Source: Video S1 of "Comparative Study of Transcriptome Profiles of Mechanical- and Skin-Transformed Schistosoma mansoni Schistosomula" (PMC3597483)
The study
Cercariae, the free-living larvae of the blood fluke Schistosoma mansoni (NMRI strain), become parasitic schistosomula on entering a host. The authors prepare schistosomula either mechanically or by letting cercariae cross isolated mouse skin, and compare the two preparations by microscopy, RNA sequencing and a metabolic assay.

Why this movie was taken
It records the mechanical preparation; a companion movie records the skin preparation. Cercariae were vortexed for about 30 s and passed about 12-15 times through a 21G needle to detach tails; bodies were separated from tails on ice-cold 70% Percoll, washed and cultured at 37°C in DMEM with serum. Transmitted-light view, inverted microscope (10x or 40x objective, not stated which), Dino-Lite camera; single panel, no stain or fluorescent marker. The separate elongated or rounded bodies are the parasites; the thin, straight-edged transparent outlines are not identified. Parasite age, frame interval and scale are not given; there is no clock or scale bar.

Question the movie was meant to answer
What do mechanically transformed schistosomula look like, and how, if at all, do their shape and position change over time?

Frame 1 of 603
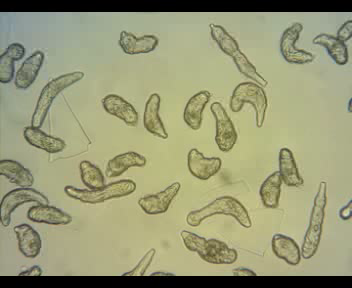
These are larval schistosomes just parted from their tails: bodies that swam as cercariae and must now live as parasites. Each is a muscular sac without skeleton or body cavity. In schistosomes generally, circular muscle beneath the tegument squeezes the body long and thin, longitudinal muscle shortens it (PMC3894222), and one-sided shortening bends it; an anterior oral organ and a ventral sucker provide grip, and gland cells supply the enzymes used to enter skin. Transformation also involves shedding the glycocalyx and rebuilding the tegument surface for warm, salty host fluid. Here shear removed the tail and no skin was crossed, so the movie can test whether such bodies still move, and whether movement carries them anywhere.

No forked tails are visible on the bodies in view, consistent with effective separation. The larvae hold very different postures: some are drawn out into slender rods with a narrow end, some are short ovals, others are curled into hooks, and one near the top has a constricted waist between two swellings. That range is what a population caught at different phases of contraction would show, though one frame cannot exclude fixed differences or injury. The granular interiors probably include gland contents and stored reserves. A small ring inside the slender larva at right could be its ventral sucker, but other organs are not resolved.

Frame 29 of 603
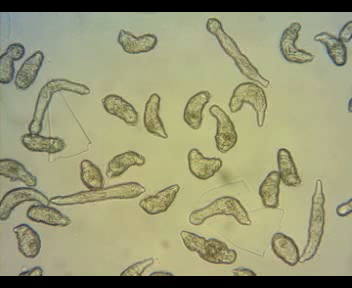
The mechanically transformed larvae are alive, and their muscle is reshaping them. Beside a small oval neighbour, one larva has gone from a short, curved body to a long, thin rod. Most of its lengthening came early, then slowed. Both ends pushed outward while its middle stayed near the same place, so it extended without travelling. Thinning as it lengthens fits circular muscle squeezing a body of nearly constant volume while longitudinal muscle relaxes.

The long larva at upper left swung its free end over into a sharp bend, probably by one-sided longitudinal shortening. Its other end then narrowed behind a small bulb, and the neighbour touching it tilted, perhaps pushed. The waisted larva near the top lost most of its constriction and rounded its pointed tip into a knob, so those features were transient contractions rather than fixed shape or injury.

Many shorter bodies barely changed, and the transparent outlines stayed put, which argues against drift. Activity is therefore uneven; quiet larvae may be resting or damaged.

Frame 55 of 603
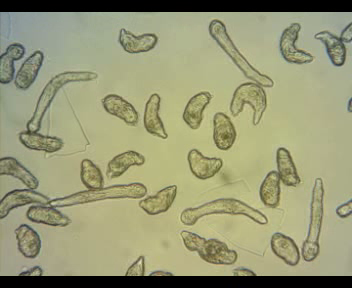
The larvae switch quickly between lengthening and shortening, and individuals do so independently. The larva between the two touching ovals and the lower waisted body first pushed out its narrow tip, then opened its bend as both ends moved apart, giving a longer, thinner body with little net travel. This fits circular muscle squeezing while longitudinal muscle on the bent side relaxes. The dark central larva did the reverse: over the middle of the interval its neck was drawn in, leaving an oval whose opposite end stayed put, probably by longitudinal contraction. The hooked larva beside it meanwhile narrowed its blunt limb to a short point, so even a curled body can squeeze one end.

The slender larva at right pulled its lower end clear of its oval neighbour, then swelled it into a bulb while its tip stayed nearly fixed. Such regional swelling suggests muscle is controlled segment by segment along the body.

At upper left, the long larva opened its bend; the neighbour at its base and the adjoining transparent outline shifted slightly, while the other outline did not, favouring a local push over drift. Many short larvae remain still.

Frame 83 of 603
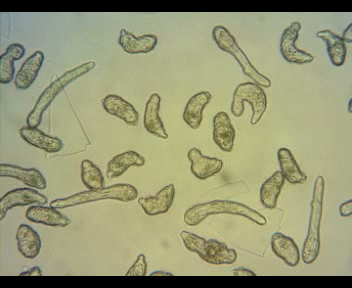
Several extended larvae are now redistributing tissue along their length, which supports regional control of their muscle. In the slender larva at right and the arched one above the lower waisted body, the terminal bulb loses its sharp neck and the thickening merges into the adjoining body. Circular muscle probably relaxes there, letting soft parenchyma spread. The rods at upper right and lower left draw in their bulbed ends while their narrower ends stay nearly fixed, so they become shorter and thicker locally, as longitudinal contraction would produce. A sucker could hold the fixed end, but none is resolved.

The upper-left larva opens its bend quickly, then changes little. The neighbour at its base keeps tilting, consistent with a mechanical push, though its own movement is possible.

Shorter bodies are active too: a bean-shaped central larva gradually forms a knob and neck, and one of the touching ovals at right extends a narrow end as its partner tilts. Bodies still change shape more than position.

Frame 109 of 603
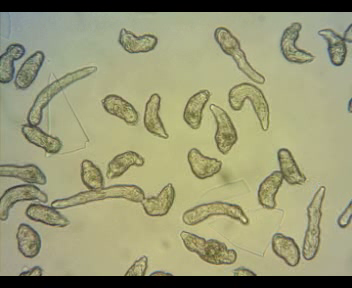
The larvae are now swapping phases: those that had lengthened are shortening, while some compact ones reach out, which suggests that much of the variety in shape is a movement cycle. The arched larva and the slender one at right progressively draw in a narrow tip, leaving a thicker shoulder behind it. Longitudinal muscle probably shortens the body while circular muscle keeps the tip narrow.

The dark central oval barely changes at first, then quickly extends a pointed end while its opposite end stays nearly in place. This is the larva that drew in its neck earlier, so it has paused and resumed; a body that looks quiet need not be damaged. Nearby, the hooked larva opens its bend, lengthening its pointed limb while its blunt limb draws in. The knob on the bean-shaped larva merges back into its body, so it too was transient.

At lower left, the long larva advances one end into contact with its angular neighbour, whose near corner then recedes, either pushed or contracting. Net travel remains small.

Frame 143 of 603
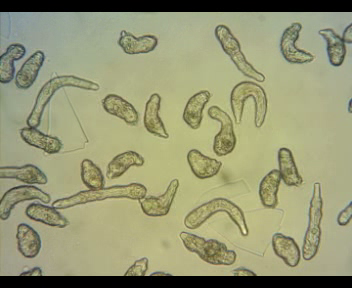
The larvae that were drawing in a narrow end at the last frame now push it out again, so shortening and lengthening alternate within one body. The arched larva smooths its thick shoulder, extends its tip and bends more deeply. The slender larva at right extends a narrow segment beyond stepped shoulders, mostly early on. Circular muscle probably squeezes soft tissue forward behind each tip.

The hooked larva first swings its pointed limb outward, then late and quickly drives a narrow cone from its blunt limb, becoming a two-pointed U. Its two ends can therefore act at different times. The dark central larva's pointed end rounds into a knob early, then curls to one side while its dark base stays put, which fits local widening followed by one-sided shortening.

The angular larva also extends an arm early, while the long upper-left larva bends again more gradually. Most compact larvae stay still. None of these strokes yields clear travel, perhaps because the ends lack firm grip.

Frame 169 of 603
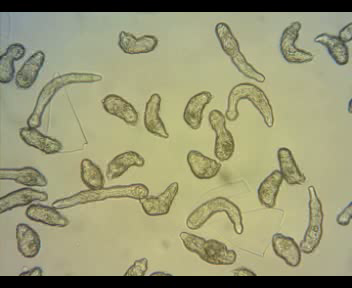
The larvae are mostly bending and drawing in ends they had extended, and the narrow tips are changing into bulbs. In the two-pointed U, the newly formed cone rounds early into a knob on a neck while the opposite limb swings outward, opening the bend. The arched larva's tip also becomes a small knob as the body shortens. Local relaxation of circular muscle at the tip, with the ring behind it still tight, would let tissue pool there. If the knobbed end of the U is its front, the knob may be the head capsule, which has a strong muscular rear margin in this species (PMC9062357).

The slender larva at right holds its straight shape at first, then quickly bows and shortens, softening its stepped shoulders and bringing its lower end against its oval neighbour. One-sided longitudinal contraction probably causes this. As the U opens, its rounding tip touches the dark central larva's neck; the neck then comes free and uncurls into a thick-headed dumbbell, perhaps helped by a push. The dark base, previously fixed, slides back slightly. That is what poor anchorage would allow: the larva is displaced a little but not carried forward.

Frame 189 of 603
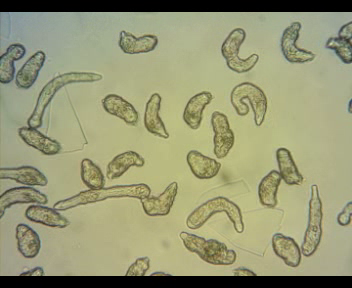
Longitudinal muscle is now dominant in several larvae, which curl and shorten one after another. The rod at upper right shows this best: its narrow limb swings across, fastest early to midway, then curls upward while the opposite end draws in, turning a straight body into a short, thick hook. Stronger shortening on the concave side would both bend and shorten it.

The two-pointed U gradually curls its knobbed limb inward, the neck behind the knob thickening and the two limbs closing together. The dark central larva's waist fills out late, leaving a stubbier body, probably as circular muscle there relaxes.

Other larvae keep their own timing. The slender larva at right straightens and re-forms its narrow tip and stepped shoulders, so that shape recurs. At the far upper right, another holds a pointed end, then pulls it in over the second half while its body and the oval touching it slide outward together. That pair does change place, though whether it moves itself or is pulled from outside the field cannot be seen. Most compact larvae stay put, and elsewhere even strong bends bring ends together without sustained travel.

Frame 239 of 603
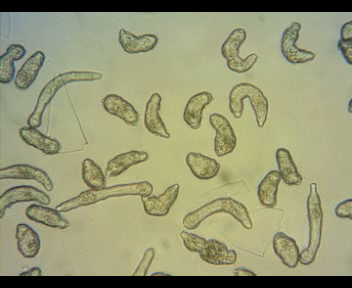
The balance has swung from curling and shortening back towards lengthening in several larvae, as expected if circular and longitudinal muscle alternate. The two-pointed U gradually uncurls its inner limb, and its knob merges into the limb. A larva at the bottom edge changes from a short, stepped body into a smooth, slender rod, mostly midway through, probably by circular squeezing along its whole length.

Timing still varies between larvae. The dark central larva puts out a narrow tip early, which then broadens into a rounded head as tissue presumably flows in behind it. The arched larva barely changes until the end, when it quickly opens its bend, rounds one end into a bulb and tapers the other. The slender larva at right also forms a bulb at its lower end, late, against its oval neighbour, while its opposite tip stays nearly fixed. At the right edge, a dumbbell-shaped larva quickly becomes oval.

The hook at upper right persists, so contraction can be held. Most bodies keep their places; the exception is the larva at far upper right, which slides on with its oval neighbour until much of it lies beyond the edge of the field.

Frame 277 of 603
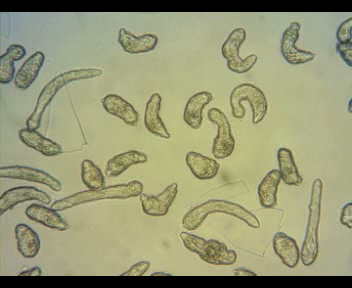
Lengthening by circular squeezing now prevails in several larvae. The arched larva stretches quickly at the start, opening its bend into a smooth, shallow arc; from midway one end swells into a bulb and hooks over while the rest stays extended. The slender larva at right loses its stepped shoulders early as its narrow tip fills out, then straightens into a rod that is thin above and fuller at its lower end. A small bump on its flank, near where the shoulders had been, could be the ventral sucker in profile or a local contraction.

The two-pointed U repeats its sequence: its inner limb first tapers to a point, then rounds into a knob and curls inward. That recurrence supports a patterned muscle cycle. The dark central larva stays compact until late, when it abruptly extends a long neck from its dark base, while the bottom-edge rod shortens and tilts.

At lower left, the long rod draws its blunt end away from its angular neighbour, opening a gap at the close. Its pointed end advances much less, so longitudinal shortening explains most of the gap, with little displacement of the whole body.

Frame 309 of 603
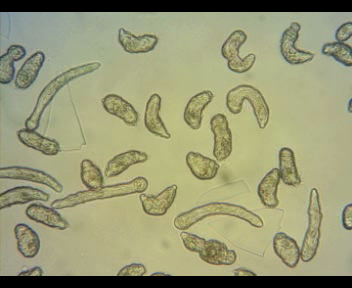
Opposite muscle phases run side by side again, and the two-pointed U reverses its own. Its knobbed inner limb first curls in until the two limbs nearly touch, then from midway the bend opens quickly. The outer limb swings away and lengthens while the knob merges into a broad, rounded end, as expected if longitudinal muscle on the concave side lets go.

The dark central larva draws its neck down, through a knobbed stage, into a stubby body. Its dark granular contents, packed in the base before, now extend farther up, so shortening probably lets interior tissue spread forward. Its base stays close to where it was.

The slender larva at right shortens late and re-forms its narrow tip and shoulders. The flank bump now lies at a two-sided shoulder, while a separate small ring shows again inside the body, nearer its blunt end. The ring is the better candidate for a ventral sucker, so the bump is more likely local contraction. The bottom-edge rod also shortens into an oval.

Meanwhile the arched larva lengthens at both ends, and the lower-left rod pushes out a sharper bulb while its other end holds. At far upper right, the larva that had slid outward comes back into the field with its oval neighbour, now tilted. Most compact larvae stay still.

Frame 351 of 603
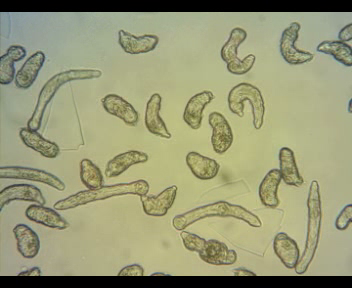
Lengthening and shortening still run side by side, but the larvae now show that either end can be the one that moves. In the dark central larva the neck end stays nearly fixed while the base, formerly the steady end, draws up toward it, mostly midway through. The result is a stout bean with granules spread through it and a slight net shift, the kind of step crawling would need if grip alternated between ends.

The slender larva at right first shortens a little, then pushes a narrow tip from its lower end past its oval neighbour. Tissue follows until it is an even, longer rod, as circular squeezing would produce.

The arched larva develops a swelling with a round outline near mid-body late on. This is probably the ventral sucker, though a local contraction remains possible.

The U closes again, its inner end tapering to a point as before. The lower-left rod shifts back into contact with its angular neighbour, undoing its earlier displacement, so lasting travel remains unproven.

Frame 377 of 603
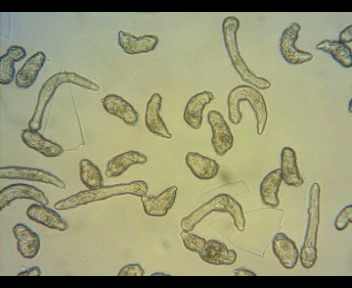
A long-held contraction now releases: the hooked larva at upper right, which had stayed curled since earlier, unbends abruptly early in the interval and becomes a rod about 1.4 times as long. Both ends move outward, so longitudinal muscle probably lets go on the concave side while circular muscle squeezes the whole body. Its posture was therefore sustained contraction, not injury.

The U first brings its limbs together, then reopens, and its pointed inner end lengthens and rounds into a blunt tip, again following the taper-then-round sequence. The arched larva instead folds, mostly early, at the mid-body swelling. A sharp bend there makes local contraction as plausible as a ventral sucker.

The slender larva at right draws up its lower end into a bulb while its opposite tip barely moves. The dark central larva lengthens its neck slightly as granules regather in its base, reversing their earlier spread. The upper-left larva bends more sharply late. Most compact larvae still hold their places.

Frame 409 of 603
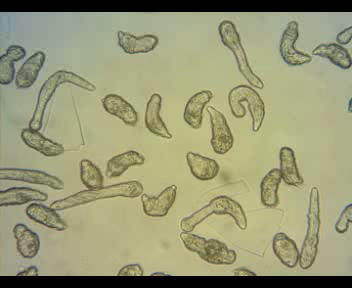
The larvae repeat their local contractions, with narrow tips and bulbs forming independently in different bodies. The recently unbent rod at upper right soon swells its upper end into a bulb above a tight neck, then straightens as its lower end tapers. Circular muscle is probably tight at the neck and slack at the bulb, so tissue pools there. In the U, the inner limb again rounds into a knob and curls inward while the outer limb shortens, repeating its earlier sequence.

The slender larva at right bows midway as its lower bulb merges into the body, then straightens; one-sided longitudinal shortening probably drives the bow. The dark central larva starts blunt, then from midway extends a narrow tip while its granular base stays near its place.

At lower left, the long rod shifts both ends away from its angular neighbour again, mostly late, reopening the gap. Having closed once already, that gap suggests back-and-forth displacement rather than sustained crawling. The folded larva largely holds its bend.

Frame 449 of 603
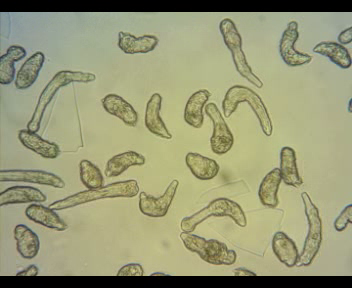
Several larvae pass from held contraction into lengthening, and they do so in brief strokes. The two-pointed U stays curled at first, then quickly uncurls midway: its outer limb swings out and lengthens, probably as longitudinal muscle on the concave side lets go. Only at the end does its blunt inner end taper to a point, so its usual taper-then-round sequence starts again. The angular larva lengthens at about the same moment, its knobbed arm becoming a smooth, slender limb.

The dark central larva's narrow tip rounds early and its neck then lengthens and thins, while granules stay packed in the base, as circular squeezing of the neck would produce.

The slender larva at right holds straight until late, then bows abruptly, again fitting one-sided shortening. At upper left, the long larva opens its bend while its base, the neighbour and the adjoining outline shift together slightly, supporting a local push. Most compact larvae stay still, and no sustained travel results.

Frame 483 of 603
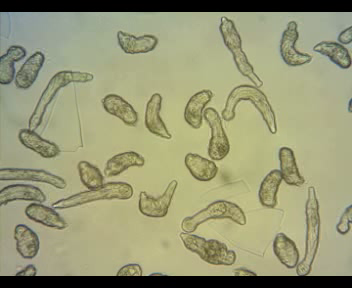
The two-pointed U completes another taper-then-round cycle, and its movement again seems to displace a neighbour. Its inner limb gradually lengthens into a fine point beside the dark central larva, then quickly rounds into a knob late on as its outer limb swings outward. Circular muscle probably squeezes the tip thin, then relaxes there so tissue fills it. As the knob meets the dark larva's neck, that neck kinks away, then straightens as its whole body shifts toward the oval beyond. A push fits best, and the two met in the same way in an earlier cycle, though the dark larva may also contribute; either way, it is weakly anchored.

The slender larva at right unbows, then extends its lower end past its oval neighbour into a bulb, probably as one-sided longitudinal contraction releases. The rod at upper right changes its rounded upper end into a narrow, stepped tip late on.

The lower-left rod lies close against its angular neighbour for most of the interval, then draws in mainly its blunt end late, widening the gap. Shortening thus explains this gap without crawling.

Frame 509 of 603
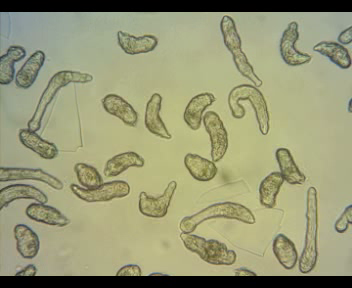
Longitudinal shortening and local relaxation now thicken several larvae, and tissue moves within them more than they travel. The dark central larva fills out its neck early and quickly, becoming an even bean as its packed granules spread upward. Its base, formerly the bulky end, then narrows to a point against the oval beyond. Circular muscle probably slackens in the neck and later tightens at the base, so either end can be squeezed.

The lower-left rod draws in its pointed end, mostly midway, and bows while its blunt end barely moves; the oval it touches shifts and tilts, probably pushed. The U gradually curls its knobbed limb inward.

The slender larva at right does the opposite of knotting: its lower bulb merges early, then its stepped tip fills into a smooth rod. The arched larva lengthens late and its round mid-body swelling fades. That does not separate a contraction from a ventral sucker, because the ring in the slender larva also disappears from view whenever that body stretches. Most compact larvae still hold their places.

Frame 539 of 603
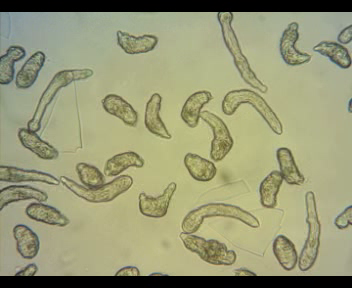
The dark central larva reverses its last stroke within this interval, shortening first and then reaching out again. Its pointed base draws up off the oval early, leaving a stubby body. From midway its opposite end quickly pushes out a fine tip, which lengthens and then fills into a broad neck as granules regather in the base. Longitudinal shortening followed by circular squeezing of the neck would do this. As the tip meets the curved neighbour, that neighbour shifts slightly away, probably pushed, and the dark larva's base ends close to where it began.

The U holds its curl until late, then opens quickly as its knob merges into a broad end, probably as longitudinal muscle on the concave side lets go. The rod at upper right lengthens from both ends late, while the slender larva at right shortens and re-forms its stepped tip.

At lower left, the bowed rod re-extends its pointed end as its blunt end also moves outward. A larva at the left edge then abruptly tapers to meet it. These reversals again favour stroking in place over crawling.

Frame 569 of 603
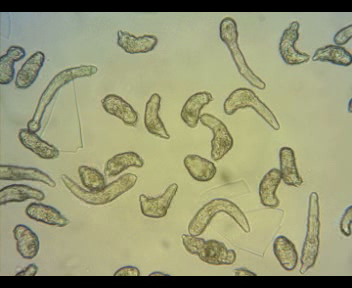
Longitudinal muscle now folds some larvae while others lengthen. The arched larva bends steadily until past midway, its two limbs swinging together, then reopens slightly. One-sided shortening along the inside of the bend, followed by partial release, would explain this. The fold no longer centres on an obvious round swelling, so a ventral sucker is not needed to explain the bend.

The rod at upper right draws in its upper end, mostly by midway, forming a bulb above a narrow neck, while its lower end moves only slightly. The U thickens its bend as its outer limb thins and draws in a little. At upper left, the long larva instead opens its sharp bend into a smooth, longer arc.

The slender larva at right changes which end is squeezed: its upper steps smooth out, and late on its blunt lower end narrows to a point. Circular muscle can thus probably tighten at either end. At lower left, the edge larva withdraws from the bowed rod, ending their brief contact. No larva travels steadily.

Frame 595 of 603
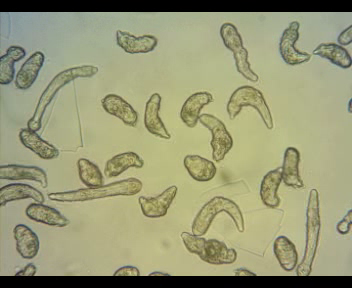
The bowed rod at lower left straightens by releasing its one-sided contraction while circular muscle probably squeezes it longer. Both ends move outward early on, and its blunt end rounds into a bulb. Its pointed end then touches the edge larva and swings clear as that larva's tip curls away. The oval lying against the rod tilts upright as the bend opens; a push or a loss of support fits, though its slightly sharper outline allows some contraction of its own.

The rod at upper right holds its length until the very end, then abruptly shortens from both ends into a waisted, stepped body, as a fast longitudinal contraction would produce. The U's inner limb again tapers to a point as its outer limb swings inward, and the arched larva folds more tightly late.

The slender larva at right first extends its lower end, which later rounds into a bulb. Most compact bodies stay still, so these larvae finish as they began: muscularly active, with little net travel.

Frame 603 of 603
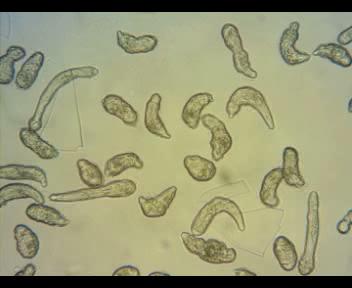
Longitudinal muscle is probably shortening three of the elongated larvae at once, each at its own more mobile end. The lower-left rod, which had just straightened and lengthened, now gradually draws in its blunt end while its pointed end moves only slightly, so it reverses its last stroke. The slender larva at right pulls both ends a little toward its middle, leaving a fuller bulb at the lower end, where circular muscle is probably slack. The rod at upper right continues the shortening begun in the last interval, now mostly by raising its lower tip, and keeps its waist.

The U and the arched larva barely change, and the compact bodies hold their places. The movie therefore ends with mechanically transformed larvae that are alive and repeatedly reshaping themselves, unevenly across the population, without sustained travel. Weak anchorage could explain that, but grip itself was never resolved.

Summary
A schistosomulum is a soft muscular sac. In schistosomes generally, circular muscle squeezes it long, longitudinal muscle shortens it (PMC3894222), and one-sided shortening bends it. The movie shows the shape changes; the muscle actions are inferred. Tails are already absent from the bodies in view at frame 1. By frame 29 one short larva had become a rod, and from about frames 55 to 143 individuals alternated lengthening and shortening, each with its own timing. The central granular larva drew in its neck by frame 55, paused, and reached out again by frame 109. The upper-right rod curled by frame 189, stayed hooked until about frame 351, then reopened by frame 377, so contraction can be held and released. The U-shaped larva repeatedly tapered and rounded one end, rounding near frames 57, 150, 263, 371 and 475. Contacts shifted some neighbours slightly, probably by pushing. Most compact bodies changed little. At frame 603 the elongated larvae were still reshaping, close to where they started.

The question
The movie answers this clearly for shape, and for position only over its own unstated duration. Mechanically transformed schistosomula are tailless, granular bodies ranging from compact ovals to rods, hooks and waisted forms. Active larvae lengthen, shorten, bend and form bulbs reversibly: compare the upper-right larva at frames 143, 309, 483 and 603. Positions change little: compact bodies that could be followed ended within about a tenth of a body length of their start, and local shifts, such as the lower-left gap opening and closing (277, 351, 409), do not add up to sustained travel. Two exceptions are modest. The central larva ended about a quarter of a body length from its start, partly after being pushed, and the far-upper-right larva slid outward and back (177–309). In the companion movie, skin-transformed larvae also lengthen and shorten mostly in place. Without age, scale or frame intervals, rates, development and any difference due to preparation cannot be judged.

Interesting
First, activity is uneven: elongated larvae stroke repeatedly while most compact ones stay nearly still. I am confident of the difference, not its cause; rest, shear damage or different maturity could explain it. The central larva's pause shows that stillness can be temporary. Tracking individuals for longer, with a viability dye and stimulation by warmth or serum, would separate these.

Second, the U-shaped larva's taper-then-round sequence recurs about every 90–115 frames, suggesting a patterned motor programme. I am moderately sure, because it rests mainly on one animal. In other work, suppressing a serotonin receptor made mechanically transformed larvae hypoactive (PMC3894222). Tracing outlines in many larvae, with and without drugs acting on serotonin or acetylcholine signalling, would test whether such control sets this rhythm.

Third, the central larva's granules spread along the body as it shortens (309, 351, 509) and gather in its base as its neck extends (377, 539). Soft tissue may act as a hydraulic filling. I am fairly sure of the redistribution, though focus and thickness could exaggerate it. Confocal imaging of labelled gland or parenchymal cells, alongside muscle, would show what moves.

